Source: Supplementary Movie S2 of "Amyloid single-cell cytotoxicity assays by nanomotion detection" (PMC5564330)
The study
The authors attach a few living human dopaminergic neuroblastoma cells (M17 line) to a poly-L-lysine-coated atomic force microscope cantilever. They record the cantilever's small fluctuations as a readout of cell activity while exposing the cells to different preparations of the protein α-synuclein (monomers, fibrils, or a crude mixture of aggregates).

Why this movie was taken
It is the optical recording that accompanies a nanomotion experiment with monomeric α-synuclein, which was given as two half doses separated by about 1 h. Single view, phase contrast, 40x objective, no fluorescent marker. The dark triangular structure is the cantilever; cells are attached near its tip (typically 3-5 per experiment). The methods give one optical image every 20 s and a chamber kept at 37 °C. There is no printed clock or scale bar, and it is not stated which part of the experiment the movie covers, when doses were added within it, or the exact concentration.

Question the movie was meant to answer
What do the cells' shape, position and movement on the cantilever look like during exposure to α-synuclein monomers, and do they change over time?

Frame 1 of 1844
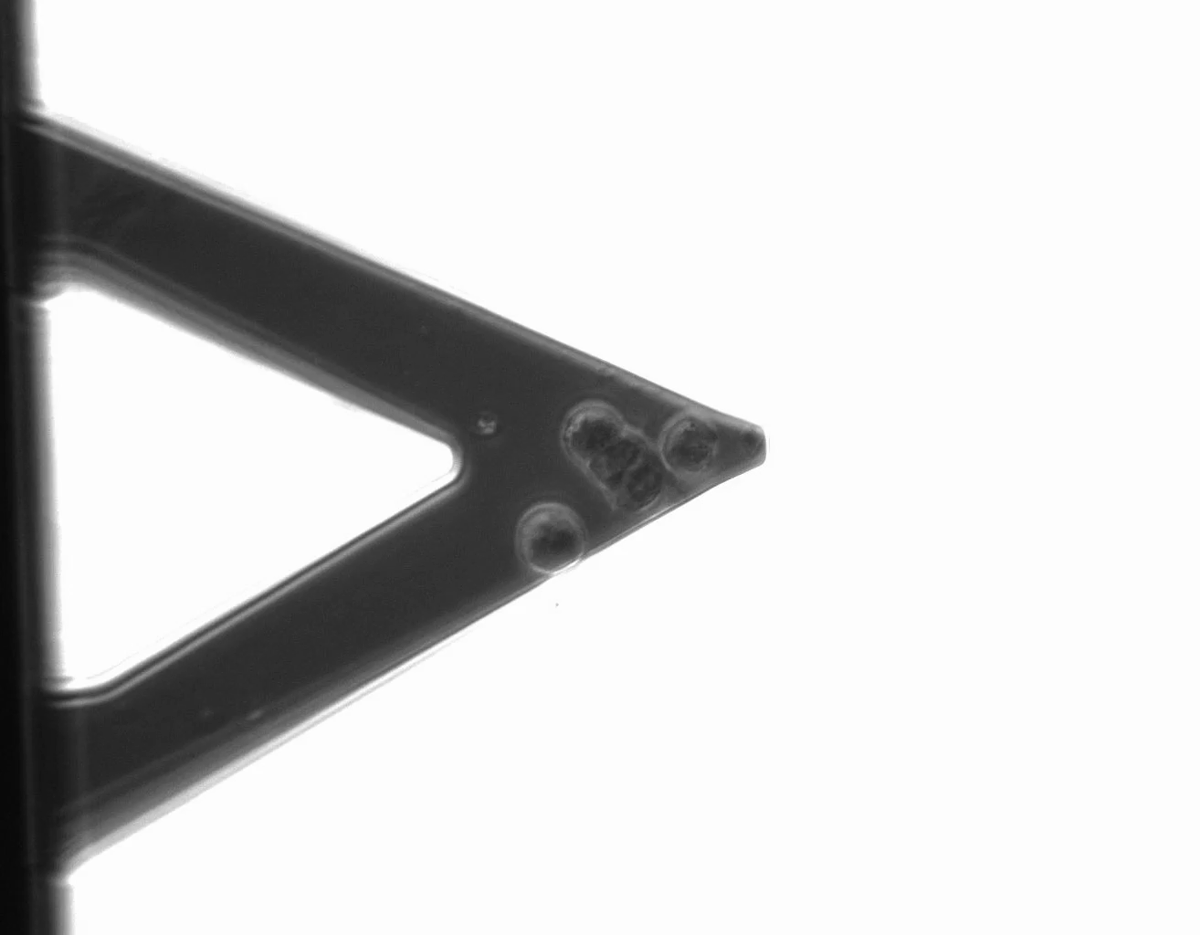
A handful of M17 neuroblastoma cells, a human dopaminergic line, sit near the free end of a flexible cantilever, held by their negatively charged surfaces binding the poly-L-lysine coat. In living cells, ATP-dependent processes such as actomyosin contraction, cortical remodelling and organelle transport push and pull on the attachment. Near the tip, where the lever bends most easily, those small forces become measurable deflections. The experiment asks whether monomeric α-synuclein, a presynaptic protein that binds acidic membranes and is disordered in solution, disturbs this activity. In other work, toxicity is linked mainly to oligomers and fibrils, so monomers may well have little effect, although they could aggregate over time.

The cells are attached but barely spread: I count about five, three pressed together in a short chain, one alone closer to the apex, and one overhanging the lever's edge. Their rounded outlines and phase halos indicate thick, domed bodies without visible neurites or broad lamellipodia, as expected of cells recently detached and replated, so rounding alone is not evidence of toxicity. Their borders look intact, with no obvious blebbing, though one still image cannot establish viability. The chain could be adhering neighbours or recently divided cells. Whether monomer is already present is unknown, so this is only a visual reference.

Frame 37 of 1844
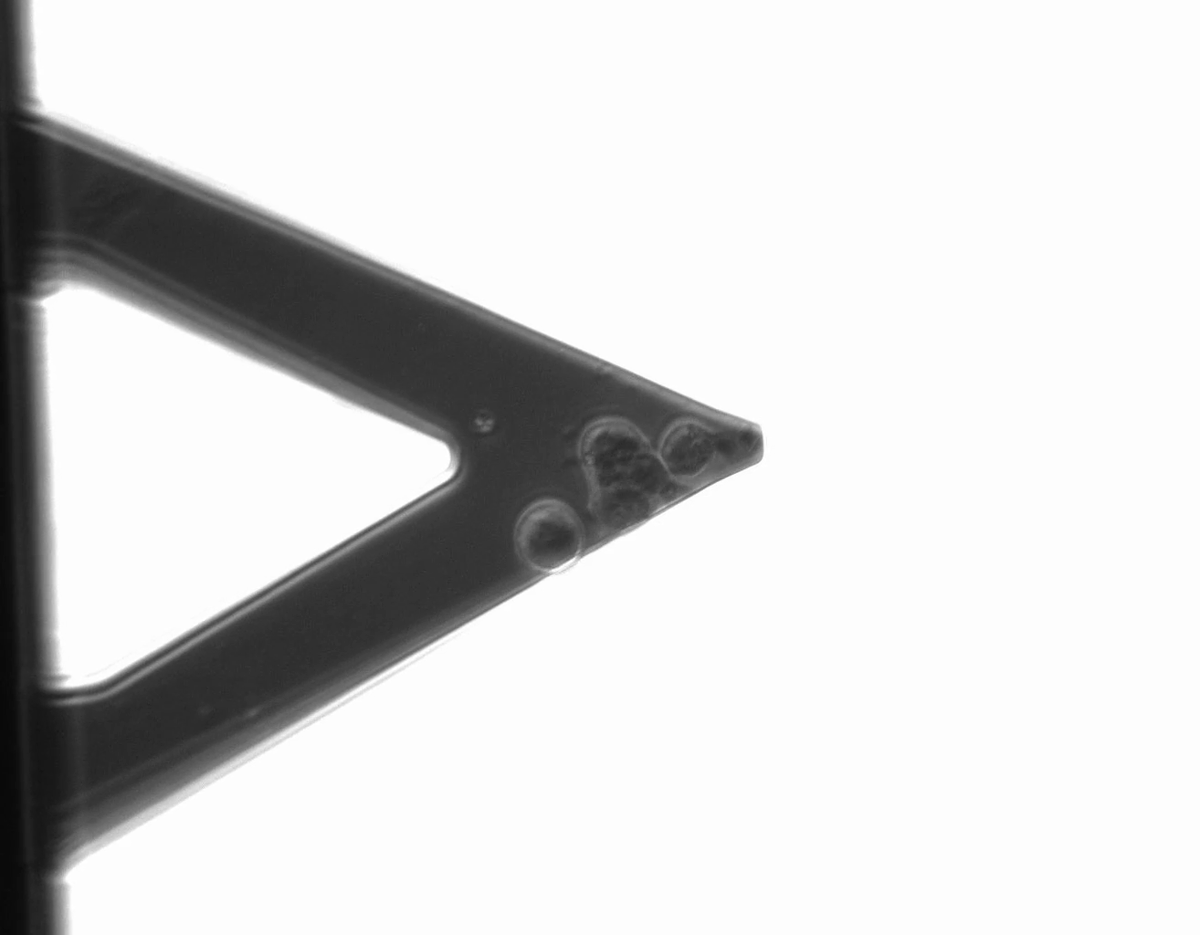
The clustered cells rearrange while staying attached, and the apex cell starts to send a process toward the tip. Over 36 frames, about 12 min if each is one 20 s image, the diagonal chain shortens into a broader, more compact group. The cell nearest the lever's edge swings toward the overhanging cell within the first 4-8 min, the cell farthest from the edge shifts toward the apex cell by about a third of its width, and the middle cell pushes a pointed margin along the edge below the apex cell. The overhanging and apex cell bodies move much less on the lever, so drift or sliding of the whole group cannot explain it.

Actin-driven protrusion and myosin contraction, transmitted through cell-cell and substrate contacts, probably drive this reshaping. From about two-thirds of the way through, the apex cell extends a dark, tapered process toward the tip while its body stays round, as a cell does when it starts to spread from one side. The overhanging cell stays domed, showing that activity differs between neighbours. I see no clear blebbing or detachment; such remodelling suggests living cells, but cannot reveal whether monomer is present or affecting them.

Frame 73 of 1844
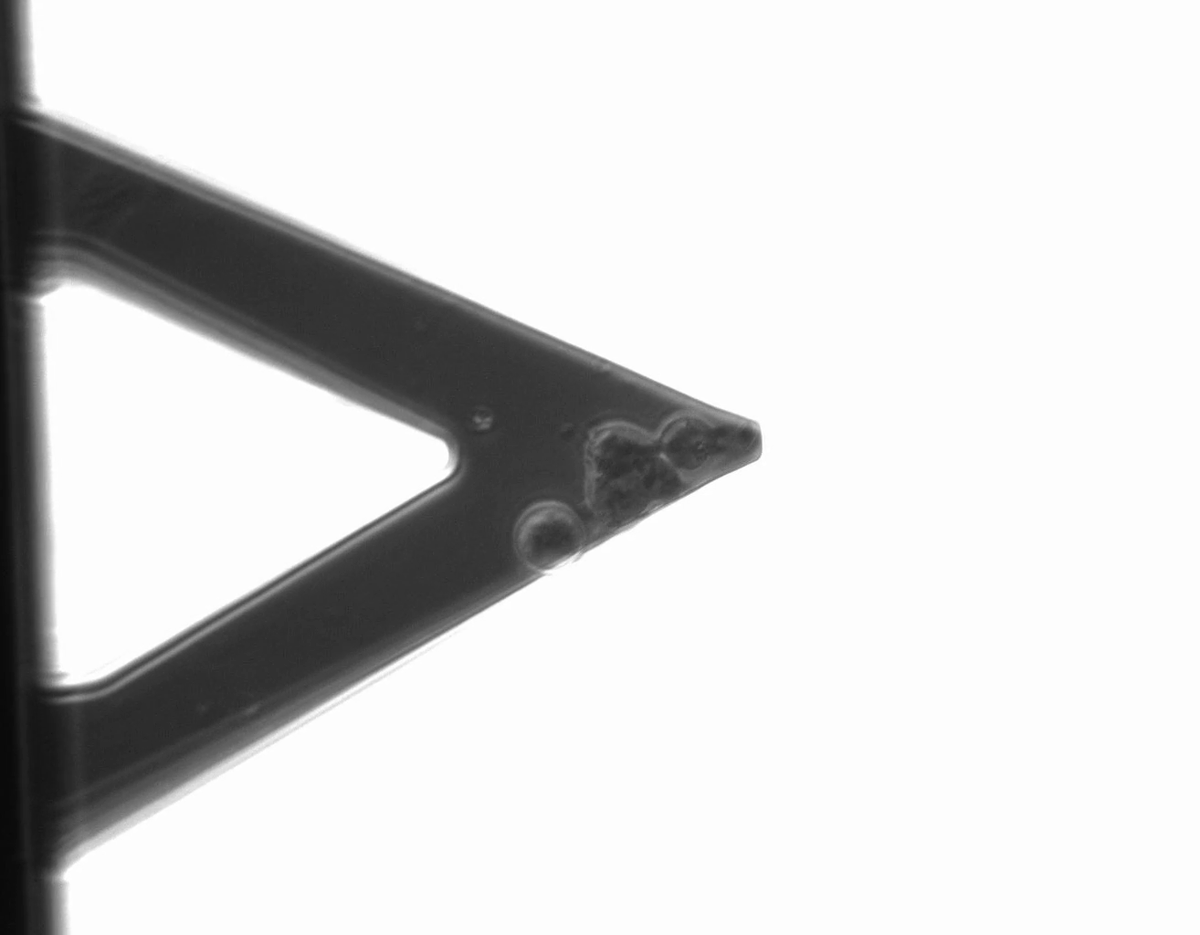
The apex cell now extends its process right to the tip, while the clustered cells spread against it and the overhanging cell stays round. Over another 36 frames (about 12 min at 20 s per image), the process lengthens until it reaches the tip by about midway, giving the apex cell a tapered outline with a rounded body behind. The cluster becomes angular, with a straighter side facing the lever's base, and its individual cell borders get harder to follow. A sharp line still marks the border between the cluster and the apex cell, so they touch closely but have not merged into one sheet.

Poly-L-lysine first holds cells electrostatically; active spreading then probably follows as actin pushes the margins outward and new adhesions resist myosin tension, which would straighten the free edge. The cluster's lower corner now reaches the overhanging cell, although overlap and true adhesion look alike here. That cell may have less lever surface to grip, or be less active. Continued spreading without obvious blebbing or detachment argues against acute damage, whether or not monomer is present.

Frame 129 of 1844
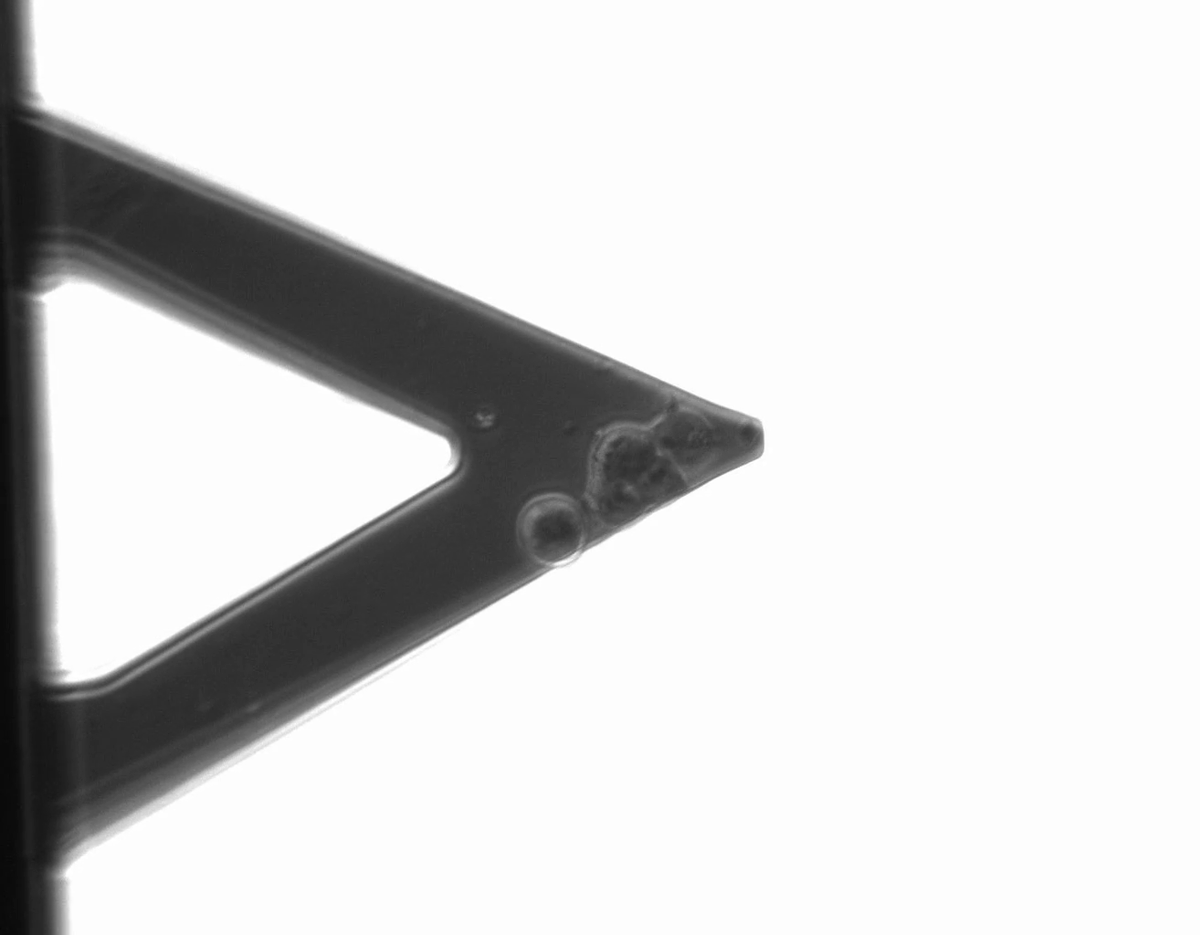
The apex cell switches its direction of spreading, giving up its process toward the tip and flattening toward the lever's opposite edge. Over these 56 frames (about 19 min at 20 s per image), the tip-directed process fades from roughly midway, while the cell body stays domed for most of the interval. A corner of the cell then advances to the opposite edge as a thin, angular margin, and in the last few minutes its bright halo and dark interior fade. Losing the halo means the cell is thinning, so actin-driven protrusion with new adhesions to the coating is the likely cause; passive collapse would be less likely to produce a directed extension. Withdrawing one protrusion while another forms is what a cell does when it repolarizes.

The sharp line between the apex cell and the cluster persists, so the neighbours press together as distinct cells. The cluster's straight side bulges into a curve again, suggesting that its edge tension is redistributed rather than fixed. The overhanging cell remains round and barely moves. No cell detaches or visibly blebs, but any monomer effect remains undetermined.

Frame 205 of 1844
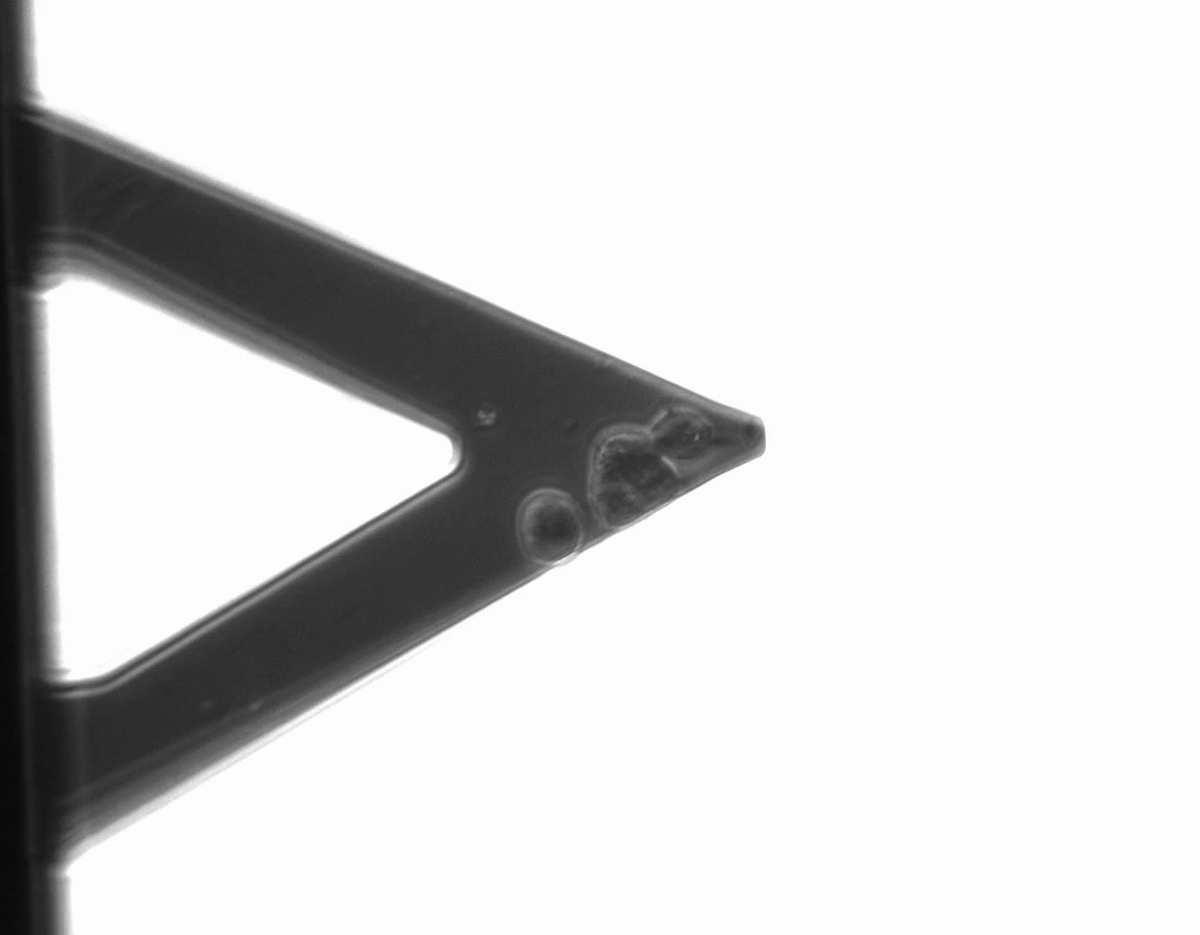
The apex cell has partly reversed its flattening: it gathers back into a thicker, elongated body along the lever edge it had just reached. Over these 76 frames (about 25 min at 20 s per image), its bright phase outline returns early and then persists, while its contact with the cluster narrows to a waist. Myosin contraction that outpaces protrusion, with weak adhesions giving way at some margins, would explain this. A focus shift is less likely because the overhanging cell and nearby lever edges change little. The thinning at frame 129 was therefore transient rather than the start of stable spreading.

The cluster also becomes smoother and more compact, and its lower corner draws back, leaving a narrow gap beside the overhanging cell. Their earlier apparent contact was thus either overlap or a weak, reversible adhesion. The overhanging cell stays round and in place. Cycles of spreading and retraction fit living, motile cells; with no detachment or clear blebbing, contraction alone does not indicate monomer toxicity.

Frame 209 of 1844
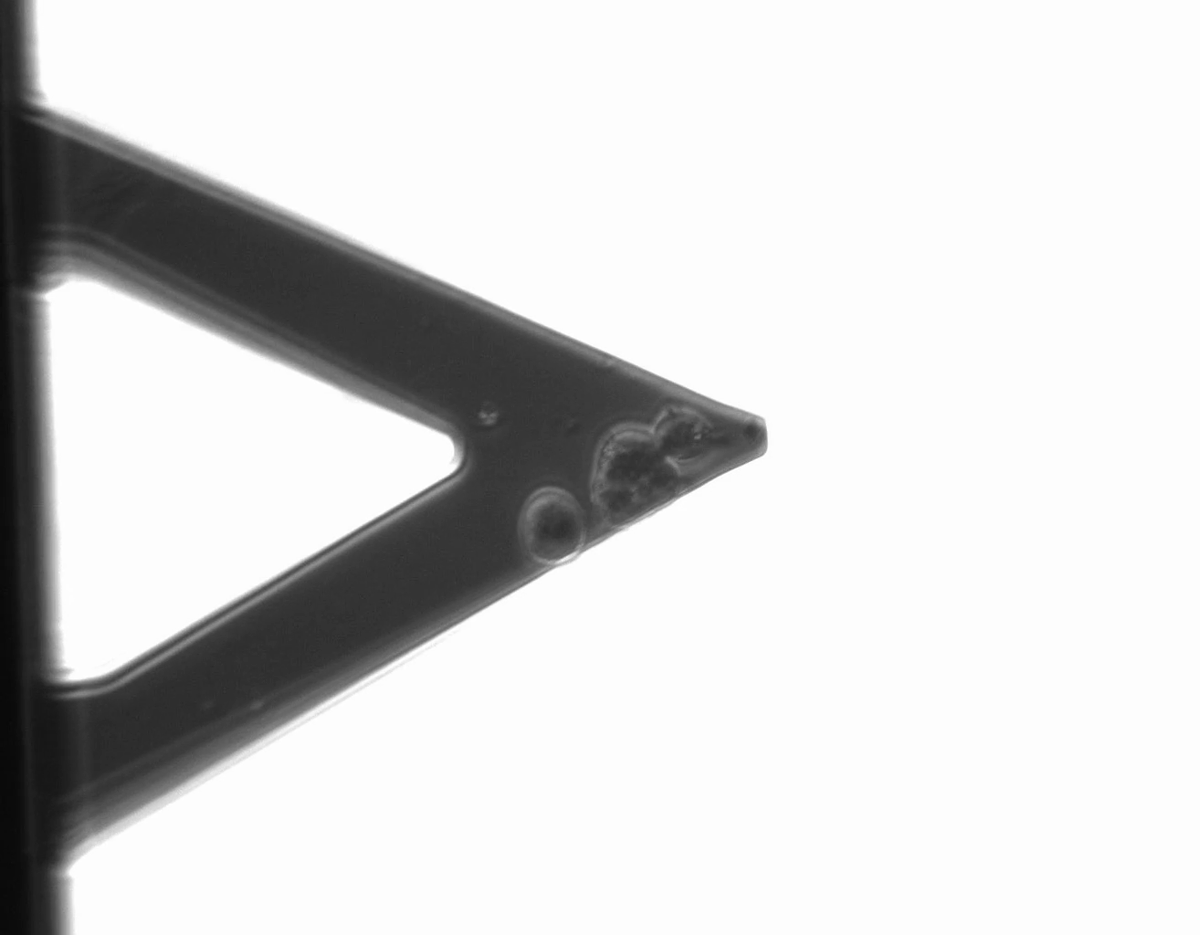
The cells hold their arrangement over this short interval (four frames, about 80 s at 20 s per image). The apex cell stays gathered along the lever edge and joined to the cluster at a narrow waist, and the overhanging cell remains round with its small gap. The contracted state reached by frame 205 therefore persists for at least this long, consistent with the earlier shape changes taking many minutes.

The cluster's interior now looks more lobed, with darker patches that may be individual cell bodies. However, the whole lever, including its fixed base, shifts at once between these images, and sharpness changes with it, so a focus change may explain part of this. Lever bending or forces from the cells cannot move the fixed base, and slow drift is far too slow; a knock or handling of the chamber is more likely. Adding protein solution is one possible cause, but nothing here identifies a dose. No cell detaches or clearly blebs.

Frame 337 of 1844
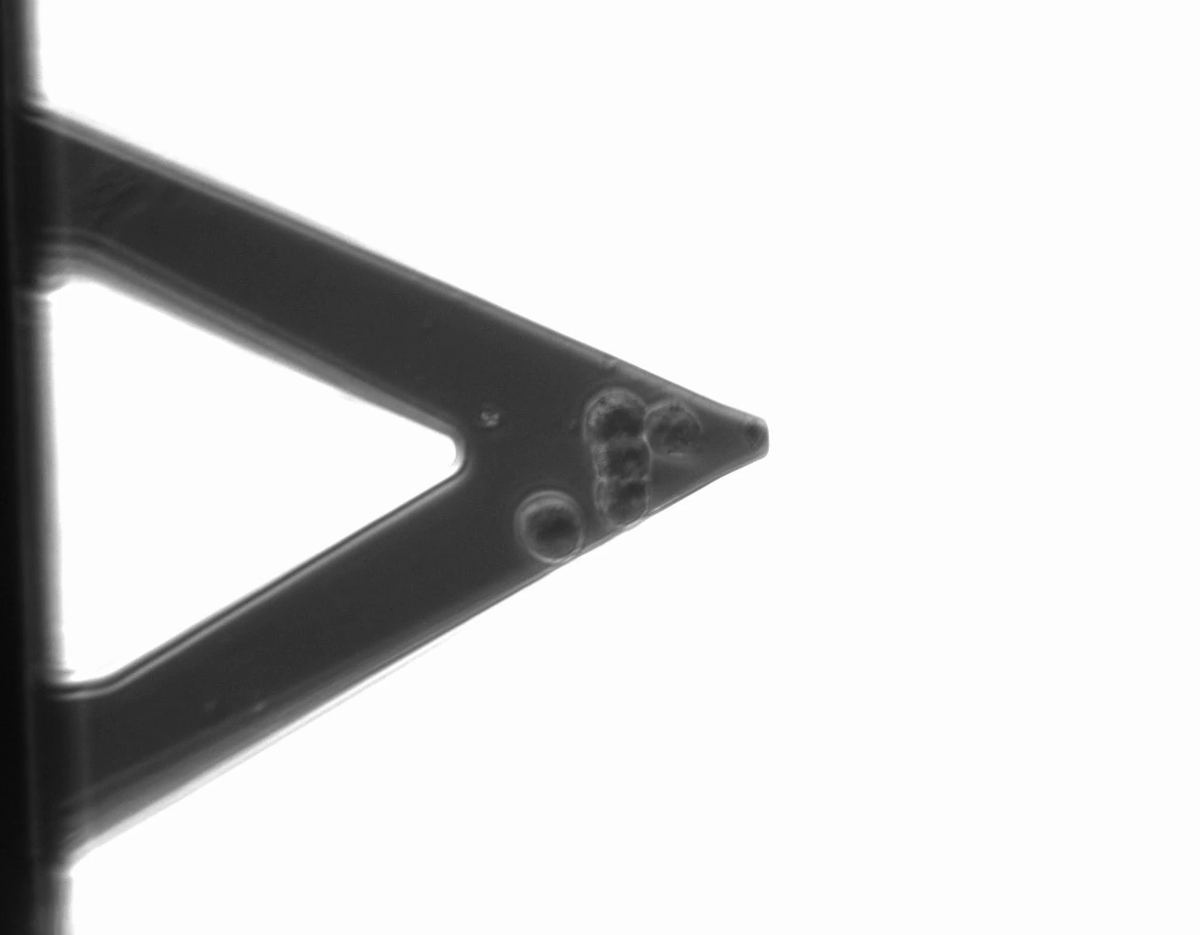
The three clustered cells are pulling out of their compact mass into a single-file column, each again a distinct, domed body. Over these 128 frames (about 43 min at 20 s per image), the lower cell stays anchored at the lever's edge while the upper cell advances toward the opposite edge. The group narrows gradually, mostly in the second half. Surface tension alone would favour a compact cluster, so the line probably reflects active crawling by the upper cell, with cortical myosin tension shrinking the cell-cell contacts. The contacts hold, and three bodies remain, so I see no division or loss.

The lobes seen at frame 209 persist and resolve into these cells, so they were at least partly real, not just a focus effect. The apex cell withdraws from the tip into a rounder shape pressed against the upper cell. The overhanging cell remains in place. Coordinated rearrangement without clear blebbing or detachment suggests living, contractile cells; it cannot be tied to monomer.

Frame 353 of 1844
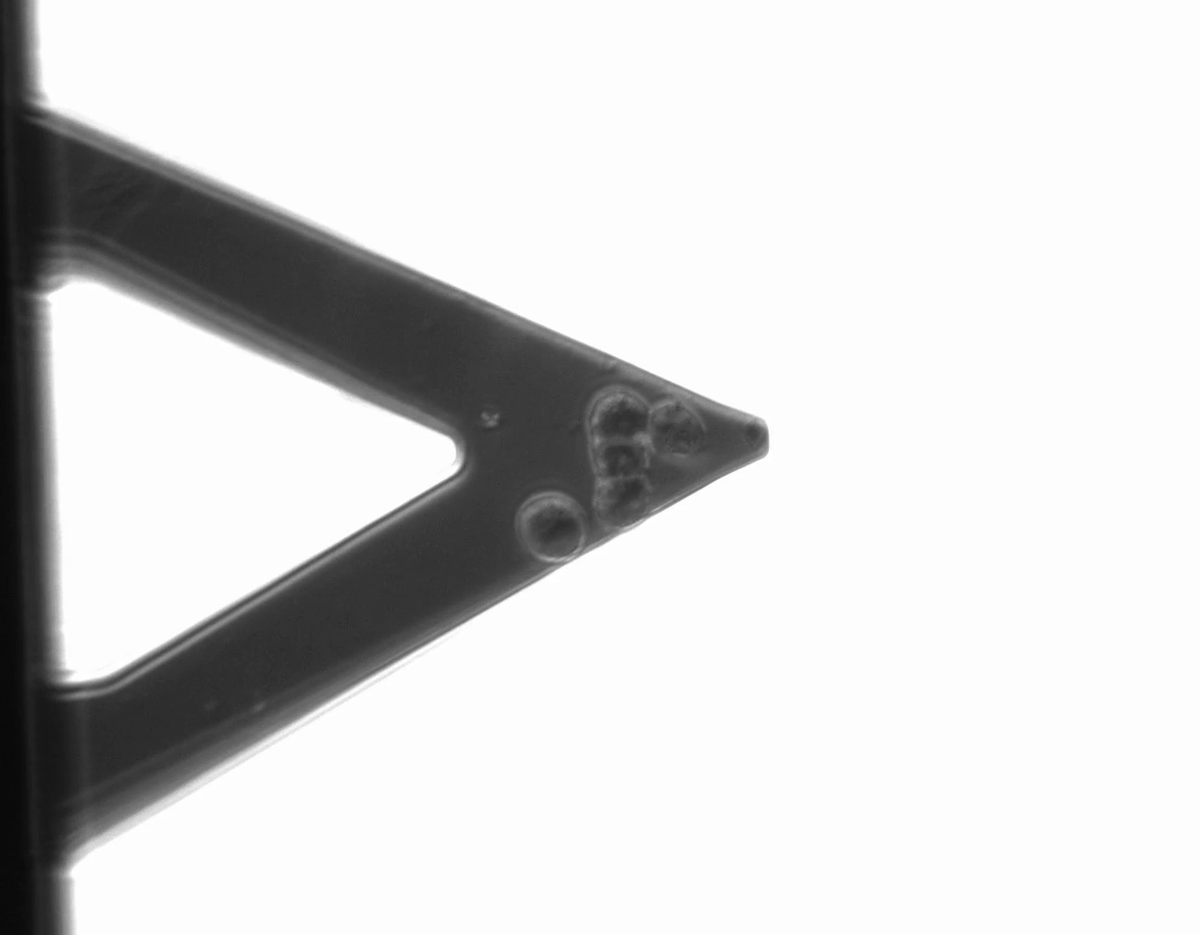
The three-cell column holds its single-file order over these 16 frames (about 5 min at 20 s per image), so the cells' contacts and attachments persist while their shapes adjust only slightly. The middle cell looks a little narrower between its neighbours, and the boundary above the lower cell is clearer. Small changes in cortical tension could round the bodies and sharpen these boundaries, though a slight change in focus could contribute. I see no further advance of the column toward the opposite edge, so the elongation described at frame 337 has slowed or paused.

The apex cell still touches the upper cell, but its outline is slightly more angular, which may reflect weak local protrusion or pulling at adhesions. It has not spread back over the tip. The overhanging cell remains round and in place. No cell detaches, divides or clearly blebs, and this brief near-stability says nothing specific about monomer.

